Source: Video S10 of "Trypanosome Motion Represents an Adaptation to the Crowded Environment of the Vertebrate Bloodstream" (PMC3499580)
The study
The authors use high-speed microscopy, micropillar arrays and simulation to examine how cultured wild-type bloodstream-form Trypanosoma brucei brucei (strain 427) swims in different surroundings.

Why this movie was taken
It is an annotated composite for deriving three-dimensional information from two-dimensional recordings. (A, left) Transmitted-light video of one cell in the bottom strip, with stills every 250 ms (0 to 1250 ms) above; printed labels mark swimming direction and in/out-of-focus zones. The top image is a time projection false-coloured by brightness as a readout of z-position (red, out of focus; green, in focus), with axes in µm. (B) Volume models of fixed cells surface-labelled with AMCA-sulfo-NHS (yellow; labelled VSG fluorescence). Arrows mark flagellar pocket (open), attached flagellum (closed) and free flagellar tip. (C) Transmitted-light video; the inset is for tracing the anterior flagellar tip along a time axis (blue). A and C are labelled 200 fps, but the paper gives 500 fps for A's source. No running clock; medium and playback speed not stated.

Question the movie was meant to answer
How do the cell body and the free flagellar tip move in three dimensions while a trypanosome swims?

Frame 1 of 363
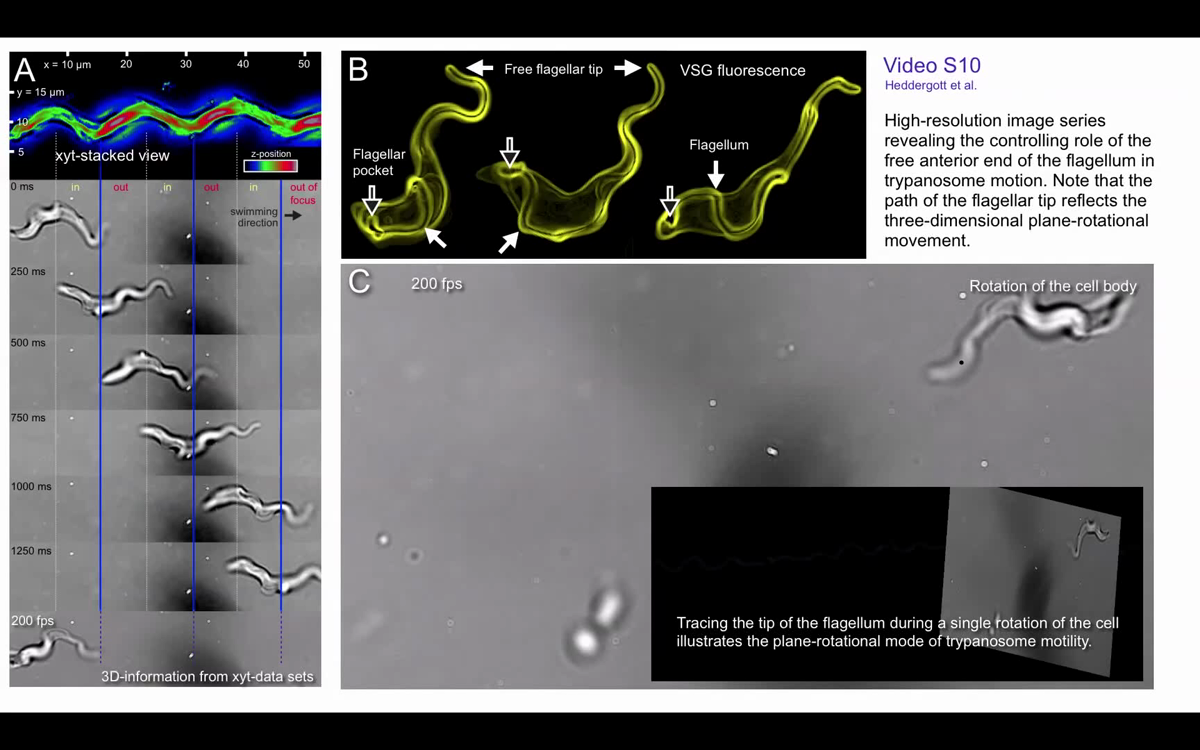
A bloodstream-form trypanosome is a tapered cell driven by one flagellum. The flagellum emerges from the flagellar pocket near the posterior end, runs attached along the body and extends beyond the anterior as a free tip. The surface-labelled fixed cells show this layout, with the flagellum curving around the body and the VSG coat outlining both. From other work, dynein in the axoneme, stiffened by the paraflagellar rod, drives waves that in forward swimming start at the tip and travel toward the base. Because the flagellum is attached along a curved path, each wave bends the body, and the cell rotates as it advances. The experiment asks how tip and body move in three dimensions, using defocus as a depth cue.

In the stills, one cell advances tip-first by about 35–40 µm in 1.25 s if the printed scale and times hold, though its frame rate is disputed. Body regions pass in and out of focus along a wavy track, and the body is alternately arched and trough-shaped, as expected if the cell rolls. The larger recording shows a cell just entering with its free tip leading, and the bottom strip holds the same cell as a mirror image, so the two are not independent and handedness cannot be read. The body is sharply bent and high-contrast, while the tip is pale and blurred, so it probably lies outside the focal plane. One frame cannot show the direction of rotation.

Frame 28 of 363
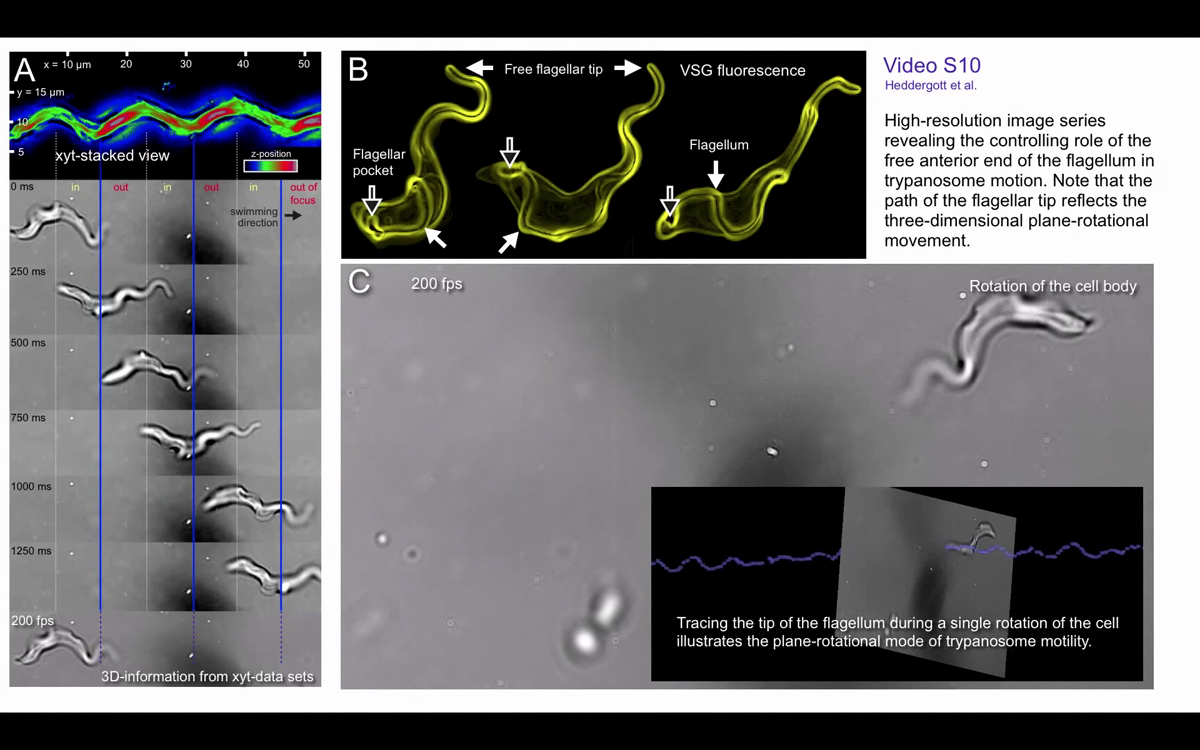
The flagellum sends a bend from its free tip back toward the cell body, which fits the tip-to-base beat that pulls a trypanosome forward. The tip first straightens, then curls into a hook. The hook moves toward the body while the distal end swings over, leaving an S-shape by the current frame. The posterior end, now clear of the edge, shows a modest net advance.

Part of this motion is probably along the optical axis. While the free flagellum looked almost straight, a bright spot appeared near its tip and shifted toward the body, as expected if a curved stretch was tilting through focus. The extreme tip stays blurred.

The body relaxes from a tight twist into a broader arc, probably as an earlier wave passes posteriorly and the cell begins to roll. A changing bend alone could look similar, so a full turn is not yet shown. The tip trace fades in all at once on both sides of the inset cell, so it records the whole passage along a time axis and includes moments the cell has not yet reached.

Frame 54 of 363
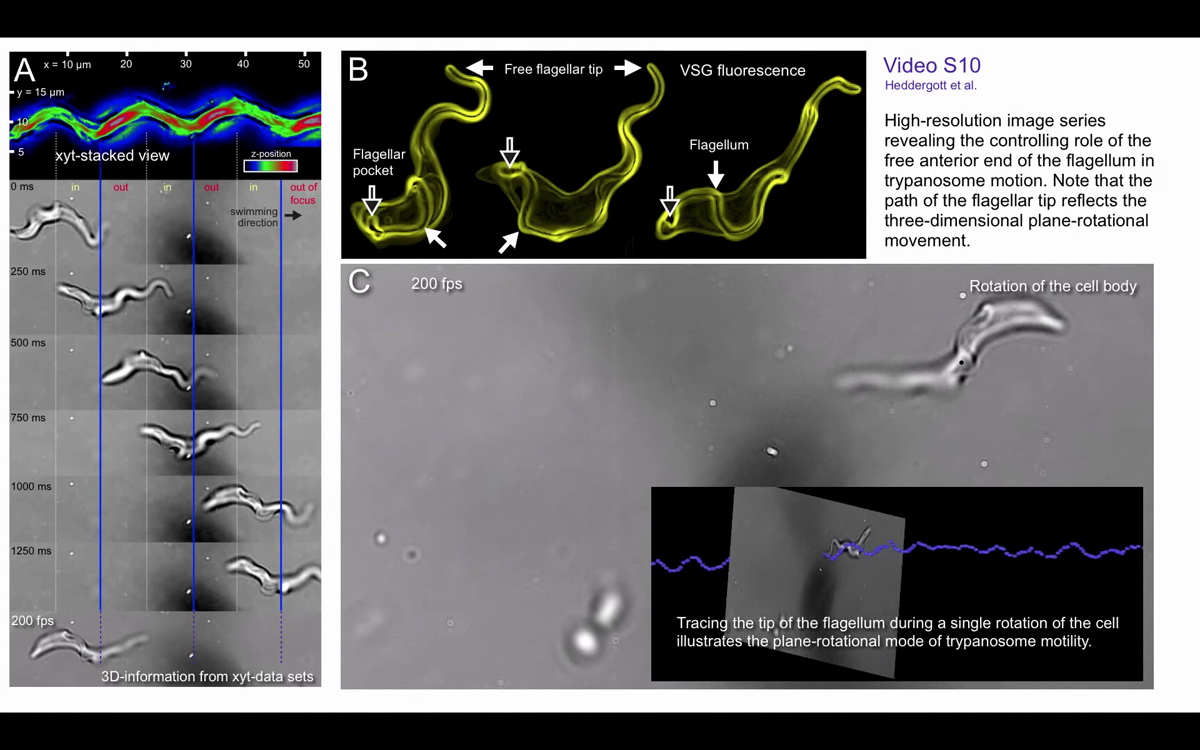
The flagellum passes its bends from the free tip into the attached region, and the cell stretches forward behind them. Over about two beats the tip swings from side to side while each bend shifts toward the body and flattens to a shallow ripple, and the free flagellum ends up almost straight in projection. A sharp bend now sits where it meets the body. The tip reaches forward about twice as far as the posterior end moves, so much of its gain is unbending rather than swimming.

The straight tip does not prove that beating has paused. It stays blurred, so its wave plane may have turned nearly edge-on to the viewer, hiding the bends along the optical axis. A fold-like line, probably the attached flagellum, has become clearer along the anterior body near the bend, and the posterior body looks narrower. Both fit the body rolling as the wave passes, although local twisting could look the same. A full turn is still not shown.

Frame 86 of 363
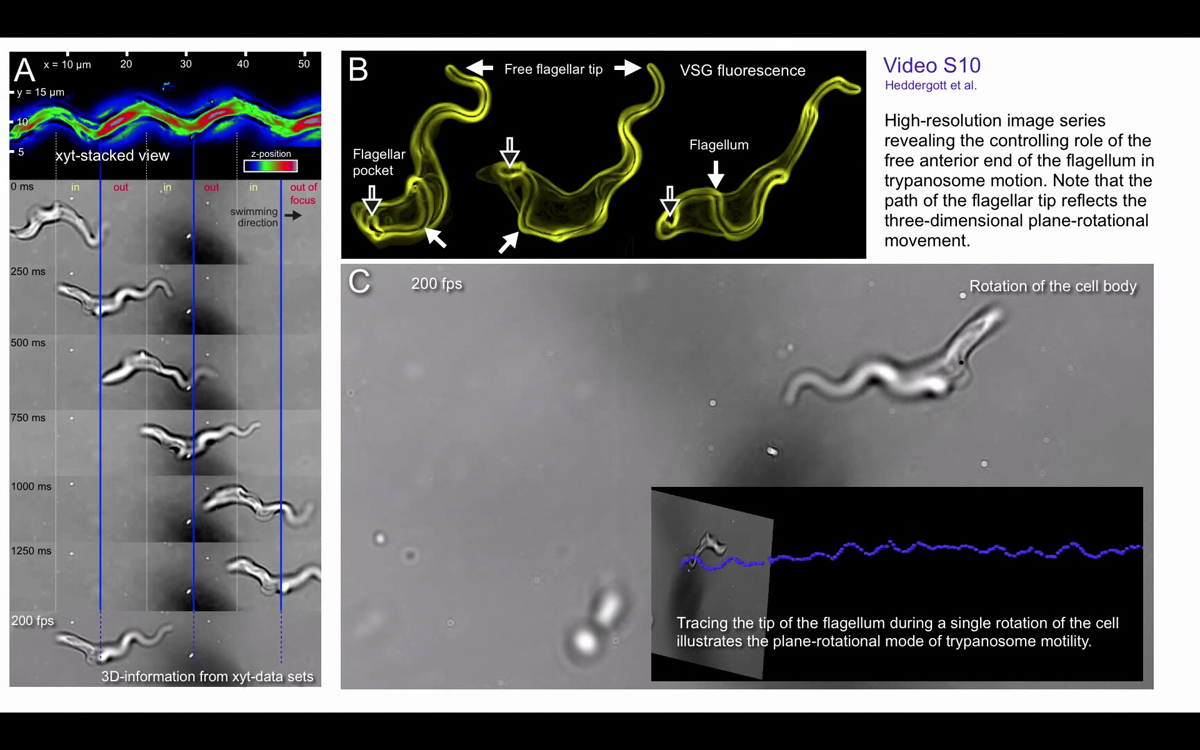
The cell's beat swings back into view, which supports the idea that its waves had turned along the optical axis rather than stopped. The free flagellum stays nearly straight at first, then shows a well-formed, bright bend close to the body, well behind the tip. A bend starting at the tip would probably need longer to get there, so a rotating wave plane explains it better, though a growing bend is not excluded. The tip then sharpens and hooks, and bends follow one another toward the body.

The cell now swims rather than just unbending: posterior end and tip advance by similar amounts. Two kinds of bend behave differently. The flagellar crests slide rearward through the field, whereas the sharp body bend stays almost fixed while the cell moves through it. The body bend is therefore probably not one of these travelling crests. It fits better a curved cell threading forward along a corkscrew path as it rolls. The posterior body changes from a broad arc to a narrow, straight profile, consistent with rolling or tilting. A complete turn is still not shown.

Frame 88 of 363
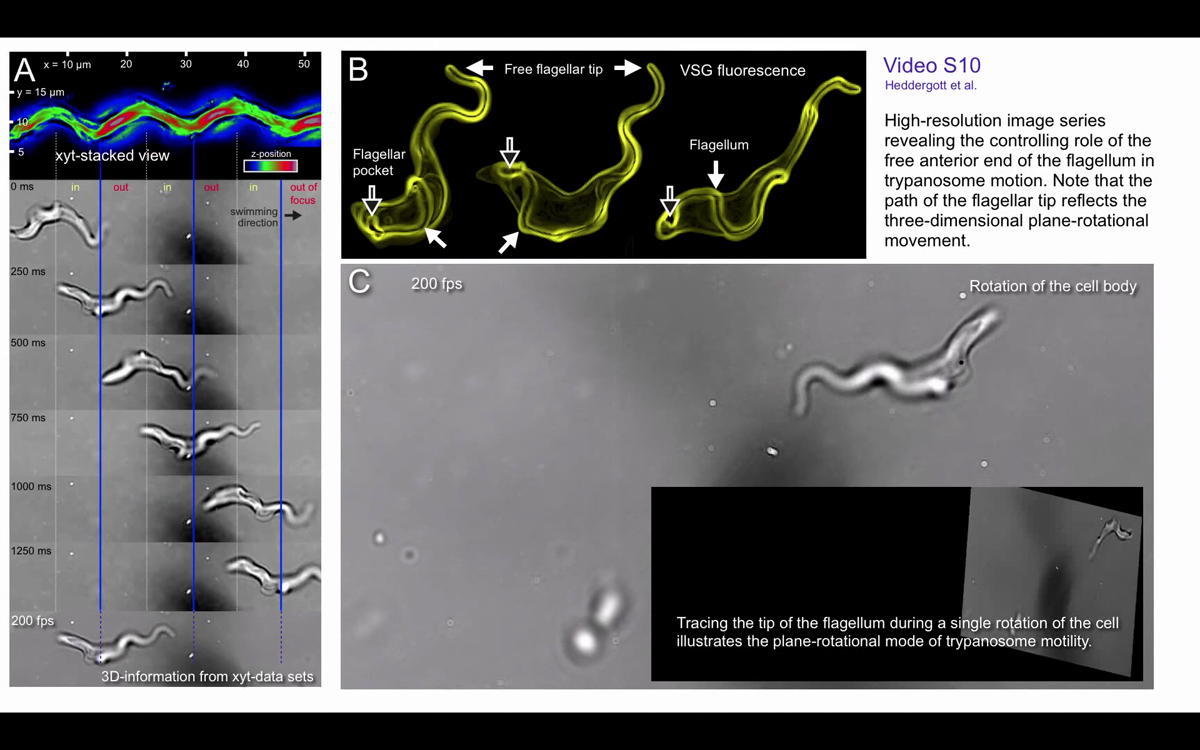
The flagellum deepens its newest bend and passes it toward the body, continuing the tip-to-base beat. The distal flagellum swings sideways and slightly back, turning the loose hook into a tighter one, and the hook's crest moves a short way toward the cell. The extreme tip therefore retreats while the posterior end edges forward, so over part of a beat its motion mainly reports bending rather than swimming speed. The tip keeps a fairly clear outline, suggesting that this bend lies largely across the line of sight, though the frames don't fix its plane.

The next bends, at the front of the body, barely shift in the field. The posterior body keeps its narrow profile, so no further rolling is evident.

The inset restarts with its own early view of the cell and no trace, which is a replay rather than a swimming event.

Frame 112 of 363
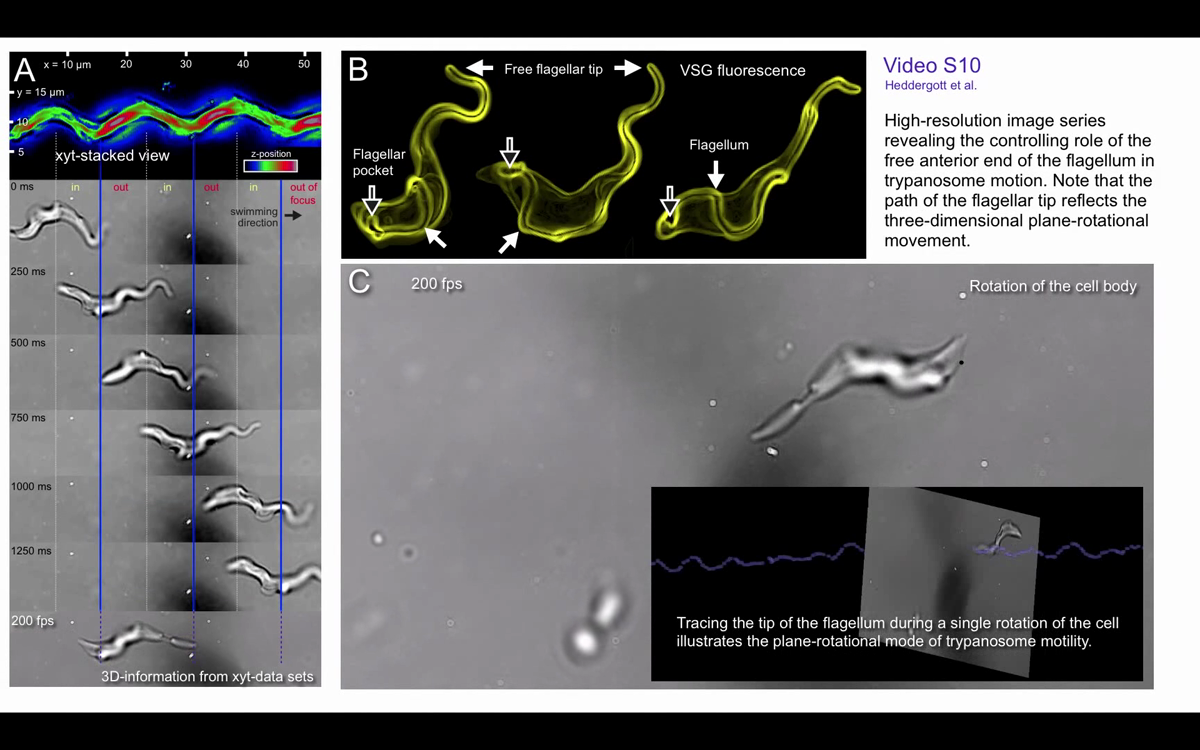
The cell's beat is probably turning edge-on again, this time as it swims steadily forward. Over about two beats the flagellum opens its hook into an S, swings its tip again and runs the bends toward the body. The free part then looks almost straight, while a bright bead appears near its tip and is replaced by a pinched, beaded stretch nearer the body. That suggests a bend still travelling tip to base, now mostly along the optical axis. A similar straight stretch with a bead moving in from the tip was seen just after the cell entered, with visible side-to-side bends and a paler straight stretch in between. Its return strengthens the case for a rotating wave plane, although an edge-on view can recur every half turn, so this alone doesn't prove a full rotation.

The posterior end and tip again advance by similar amounts. The rear body bend hardly moves in the field, so the posterior arm draws up toward it and shortens to a pointed profile. The anterior body meanwhile shows a broader, paler face, consistent with rolling, though tilt could contribute.

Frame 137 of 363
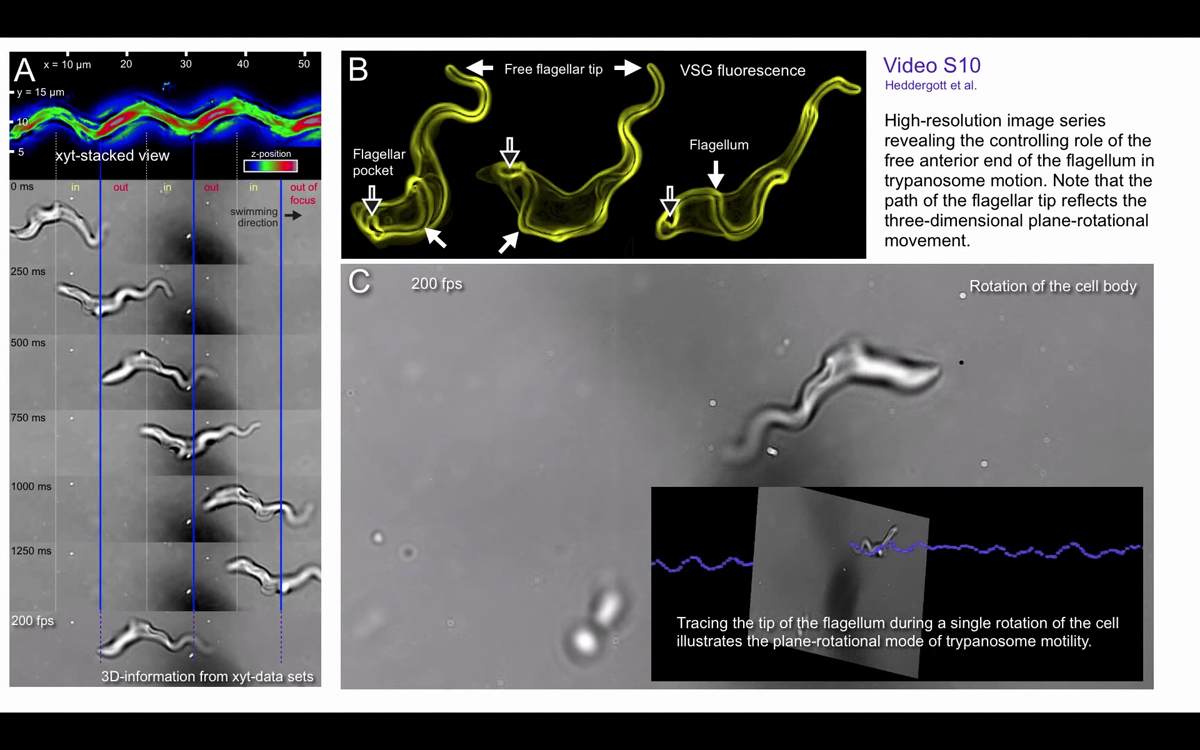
The flagellum's beat turns back across the line of sight and runs through about two tip-to-base cycles, so the straight look just before was a matter of viewing angle, not a pause. The tip hooks and draws back, reaches forward again, then hooks to the same side and reaches forward once more. Each crest moves toward the body while the next forms distally, leaving two or three bends in series. The tip becomes pale as it swings out, so part of its path probably still lies along the optical axis.

The body changes more slowly than the tip. Its forked posterior profile closes into a single blunt end, and a double contour, probably the attached flagellum beside the body, becomes clearer at the front. Both fit the cell rolling by only a fraction of a turn per beat, though twisting could contribute. The posterior end advances while the main body bend, now an arch further forward than the previous trough, stays nearly fixed in the field, so the body is again threading through its own curved path while flagellar crests pass over it. A complete turn is still unproven.

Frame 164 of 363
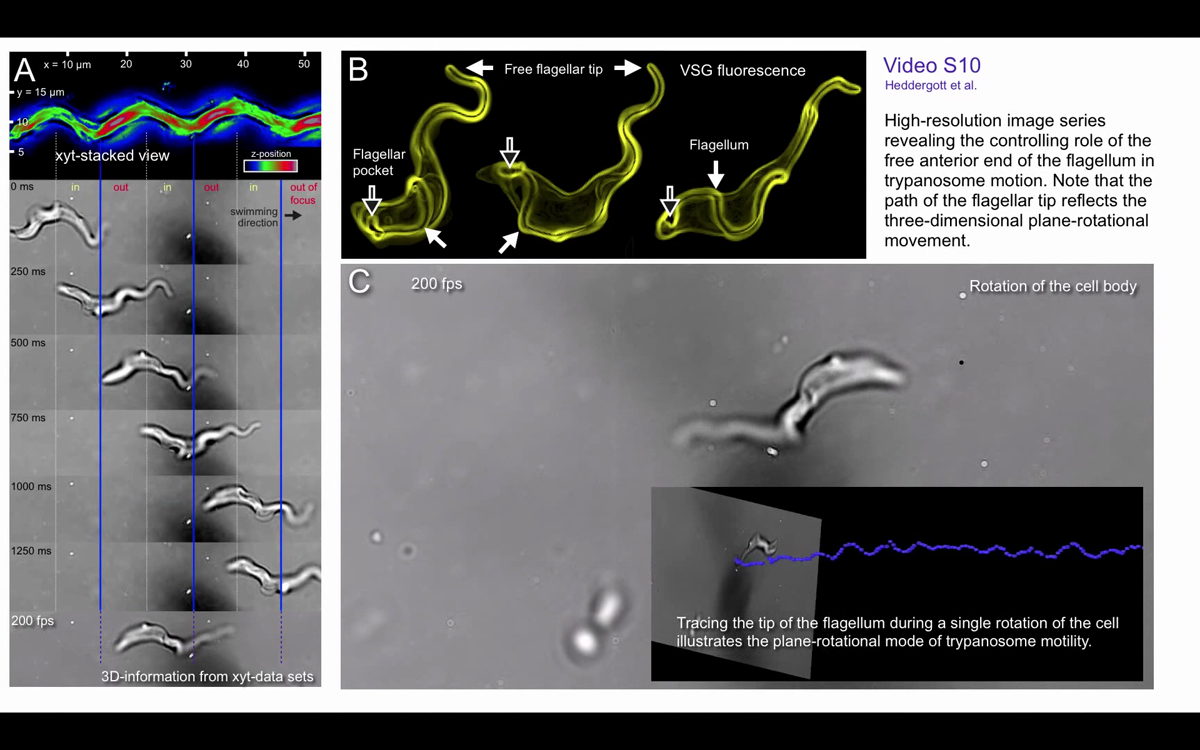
The flagellum keeps sending bends from tip to base, and its free part again turns pale and nearly straight in projection after about two more hook-and-extend cycles. At the front of the body, one bend slips rearward, then a new sharp bend replaces it further forward and also moves back, so beating continues. The straight look therefore again suggests that the distal wave is tilting along the optical axis; a real drop in amplitude is not excluded.

The body changes face as it advances. Its blunt posterior tapers, a small bump appears on the outer edge of the main bend and then flattens, and a lengthwise line crosses a broader body. This is probably the attached flagellum rolling from the edge onto the visible face, though twisting could contribute.

The body outline and the pale, straight tip now closely repeat the view around frame 54, whereas the view midway between, around frame 112, was quite different. One full cycle of views in about 110 frames fits one turn of the cell. Over it the flagellum has beaten about ten times, while the main bend of the arch has stayed nearly fixed in the field.

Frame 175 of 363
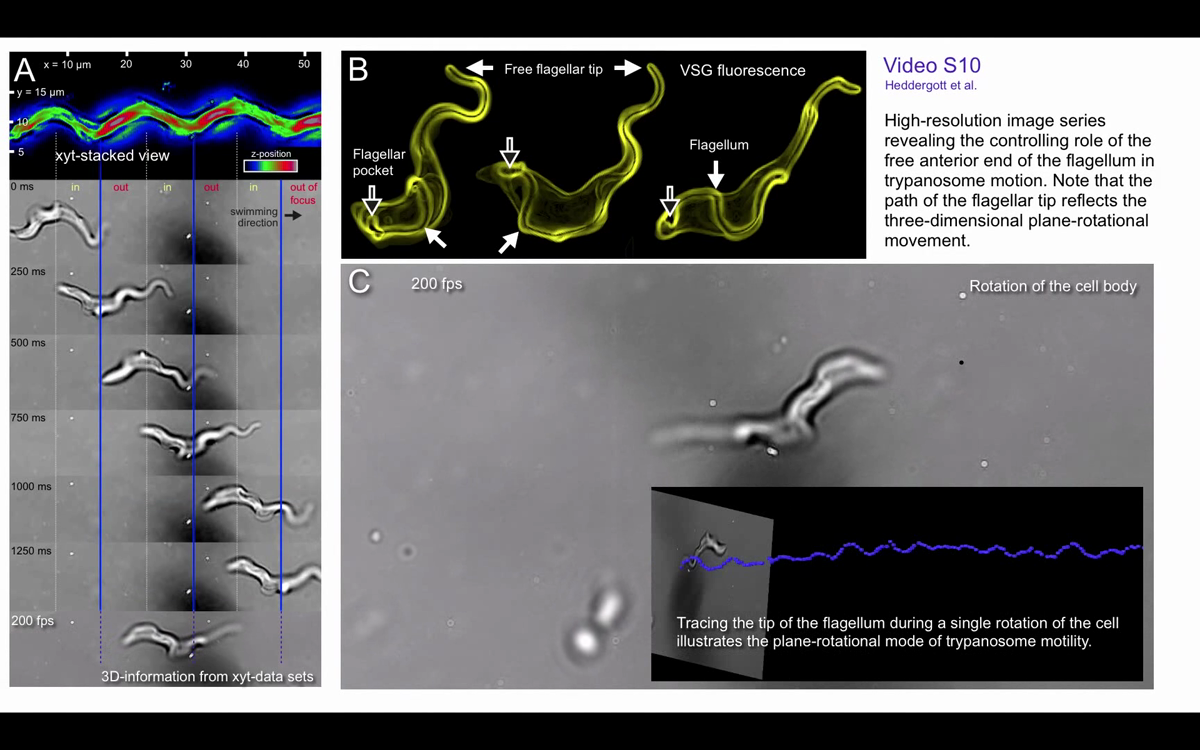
The flagellum starts another beat at its tip. Its free end hooks sideways, and the crest moves toward the body while the tip swings forward again. The free part then looks straight and pale, with a dark-edged stretch along its proximal half that gives way to a bright bead close to the body. This is probably the same bend, first seen across the line of sight and then along the optical axis. Seeing a hook pass into a bead supports tilting over a drop in amplitude, although the bead could belong to the next bend.

The posterior end and tip gain similar distances, so the cell is swimming forward. Its posterior arm shortens and narrows while the small bump on its outer edge smooths away, consistent with slow rolling or tilting.

The tip trace ends at the current tip because the inset replay has reached the end of its recorded passage.

